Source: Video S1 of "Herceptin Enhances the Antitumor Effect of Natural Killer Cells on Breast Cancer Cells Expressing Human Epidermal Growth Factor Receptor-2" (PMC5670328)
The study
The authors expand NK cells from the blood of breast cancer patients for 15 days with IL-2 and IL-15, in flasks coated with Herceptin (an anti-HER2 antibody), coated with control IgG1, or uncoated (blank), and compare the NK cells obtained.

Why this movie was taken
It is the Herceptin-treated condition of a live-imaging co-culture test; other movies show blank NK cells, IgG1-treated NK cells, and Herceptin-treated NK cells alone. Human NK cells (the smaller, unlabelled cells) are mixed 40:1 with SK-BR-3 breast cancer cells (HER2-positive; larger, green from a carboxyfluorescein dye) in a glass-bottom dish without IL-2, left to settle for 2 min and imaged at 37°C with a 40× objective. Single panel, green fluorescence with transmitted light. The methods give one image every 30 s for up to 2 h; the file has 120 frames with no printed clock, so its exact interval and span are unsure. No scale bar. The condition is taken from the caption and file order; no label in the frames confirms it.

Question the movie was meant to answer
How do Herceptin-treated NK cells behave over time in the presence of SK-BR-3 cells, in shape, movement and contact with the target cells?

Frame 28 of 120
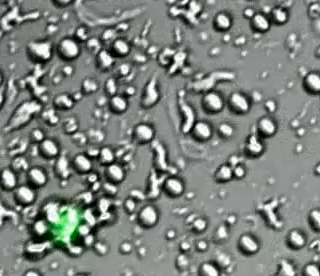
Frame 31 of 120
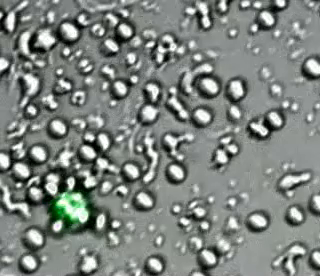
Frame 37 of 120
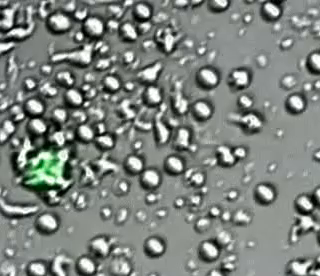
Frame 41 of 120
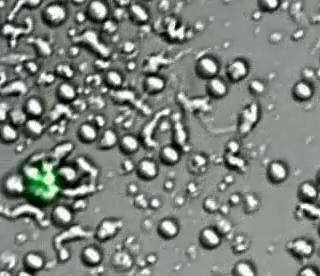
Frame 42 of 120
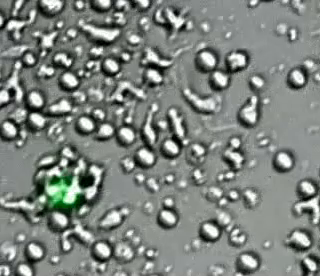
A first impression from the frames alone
The back-and-forth towing hides a strongly biased net transport of the tumour cell. The notes describe a tug-of-war with reversals. A pale ghost body gives a better reference: it keeps nearly the same sideways position for about 90 frames and shifts only with the field, as the three-armed cell does. By eye, the target starts about four NK-cell diameters below this body (frames 28-31), is nearer at 37, falls back at 41, and is still below it at 48 and 54. It is above it by 68 and more than two diameters above by 92. That is roughly six NK-cell diameters of net travel over the glass, with only partial setbacks after frame 41. With the earlier run along the lower edge (frames 1-18) and the final sideways exit (85-103), the path bends one way: along the edge, up, then across. Inference: traction from many NK cells does not average to zero, so the collar may hold a slowly changing polarity. Slow flow acting on a tall, weakly attached cell could also produce a smooth arc.

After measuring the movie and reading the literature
Killer-cell crowd hauls a tumour cell across glass
One breast cancer cell covered by Herceptin-expanded killer cells moved about eight killer-cell widths across the glass while the single targets in two control movies stayed put, but this one jerky track does not show that the movement had a preferred direction.

A green SK-BR-3 cell wearing a collar of NK cells does not stay where it began. The first reader called this strongly biased net transport. The transport is there in 1 of 1 Herceptin targets and 0 of 2 control targets; the bias is not established.

What cannot be tested comes first. There are no beads, no targets without NK cells and no second Herceptin target, so cause and generality stay open. One needed test, whether collar asymmetry leads motion, came out negative: it matches past movement as well as future movement.

The field drifts by over 100 pixels, nearly in step with Video S2. After registration a round cell stays within about 3 pixels, although the pale body nearest the path tracks poorly late on. The target then moves 148 pixels between frames 28 and 92, roughly 7-9 NK diameters, with the setback at 41 and partial ones after. The route goes left, up, then right, in runs separated by dithering. Blank and IgG1 targets end within 10 pixels of their start.

Neighbouring cells matter. My first tracer test discarded fast steps, so I repeated it with a wide search. In three of four runs nearby round cells move partly with the target and the effect fades with distance; beyond 140 pixels it is near zero in the first and third of these and weak in the second. That looks like local hauling of a crowd, not a stream. The last rightward run is less clean: distant cells creep the same way at about a quarter of the target's speed, nearby ones hardly at all. Some round cells also travel far by themselves. NK traction as the force is an inference.

Against bias: direction memory is gone by lag 2 and the MSD exponent is 1.17; the longest run is ordinary for shuffled steps; only 20 of 63 choices of start and end frame give p below 0.05. For it: p of 0.01-0.03 for frames 16-96 in block nulls. An unbiased active walk remains the default.

The paper reports NK migration, shape and adhesion, and no passage found mentions target movement. Figure 3A shows the target in two places without comment; its panels match about frames 20 and 84, and the Blank pair looks reversed relative to Video S2. The supplement is flow cytometry. Dragging of targets by activated human NK cells is already stated, data not shown, in PMC3945532; several amoebae together move large cargo in PMC6364505. What is left as new is one measured, many-cell case. Many targets with and without NK cells, plus beads, in wider fields would decide the rest.

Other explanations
1. Stage drift: excluded (<2%). About 55 of the roughly 194 px apparent rise in 28-92 is drift and is removed.
2. Bulk flow: main cause unlikely (about 7%), minor contribution possible. Against: far cells did not follow in 7-16 (-0.11 ± 0.32 px/frame beyond 140 px, target 10.1) or 62-73; the runs differ in heading; the S2 target did not move. For: in 82-98 distant round cells moved 1.0-1.4 px/frame along the run (target 4.5) while near ones did not (0.3-0.5), and in 41-50 far ones moved 0.97 ± 0.34 (target 5.35); checks. Round cells creep by 0.75 px/frame mean to the right in this movie and 0.58 in the blank one, although median creep is 0-0.4, so some of the rightward leg may be shared creep. My first tracer test cut links at 8 px/frame and so understated neighbour motion; checks replace it.
3. Unbiased active walk, NK pulls averaging out in the long run: about 55%, the default for the 'bias' part. For: 43 of 63 windows p > 0.05, ordinary longest run, no direction memory. Against: p 0.01-0.03 for 16-96.
4. Tumour cell's own crawling: about 10%. It stays compact and both control targets are still, but no NK-free target was filmed.
5. NK crowd migrating together and carrying the target: about 20%, overlaps with the best explanation; the clump leaves the field.
Also against a special target: some round cells travel far, 90th percentile 38.5 px in 16 frames against a target median of 45.7 (round median 8.5).

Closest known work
Nearest: PMC3945532 (opened in passages). Human NK cells in microwells; states that in attachment periods NK cells, 'in particular' activated ones, occasionally 'dragged target cells along' (data not shown), and that some moved at considerable speed while conjugated. Same: activated human NK cells displacing a target. Left as new: a drift-corrected track of 1 target under a many-NK collar, with 2 still control targets.
PMC6364505 (opened in passages): Dictyostelium carries particles, and several cells move cargo too large for one. Same principle, inert cargo, some of it along imposed gradients.
PMC1828617 and PMC6122987 (opened in passages): NK serial killing and CD16 shedding aiding detachment; nothing on target transport in those passages. PMC7669268 (not opened): CTL swarming, recruitment rather than transport.

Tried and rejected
Whole-frame cross-correlation drift: gave +65 px in x in the main movie against +7 by registration, pulled by moving NK cells. First IgG1 segmentation lost the target; redone at a higher threshold, no frames lost. Three-armed cell as a reference: tracker not on a fixed position before about frame 72. Flow-tracer test with an 8 px/frame link limit: biased toward slow cells, replaced. Collar leads motion: no lead over lag. Longest-run excess: none. Window-independence of the bias: failed, 20 of 63 windows p < 0.05. Searches on dragging and cargo returned no paper whose title or opening concerned many NK cells moving a target.

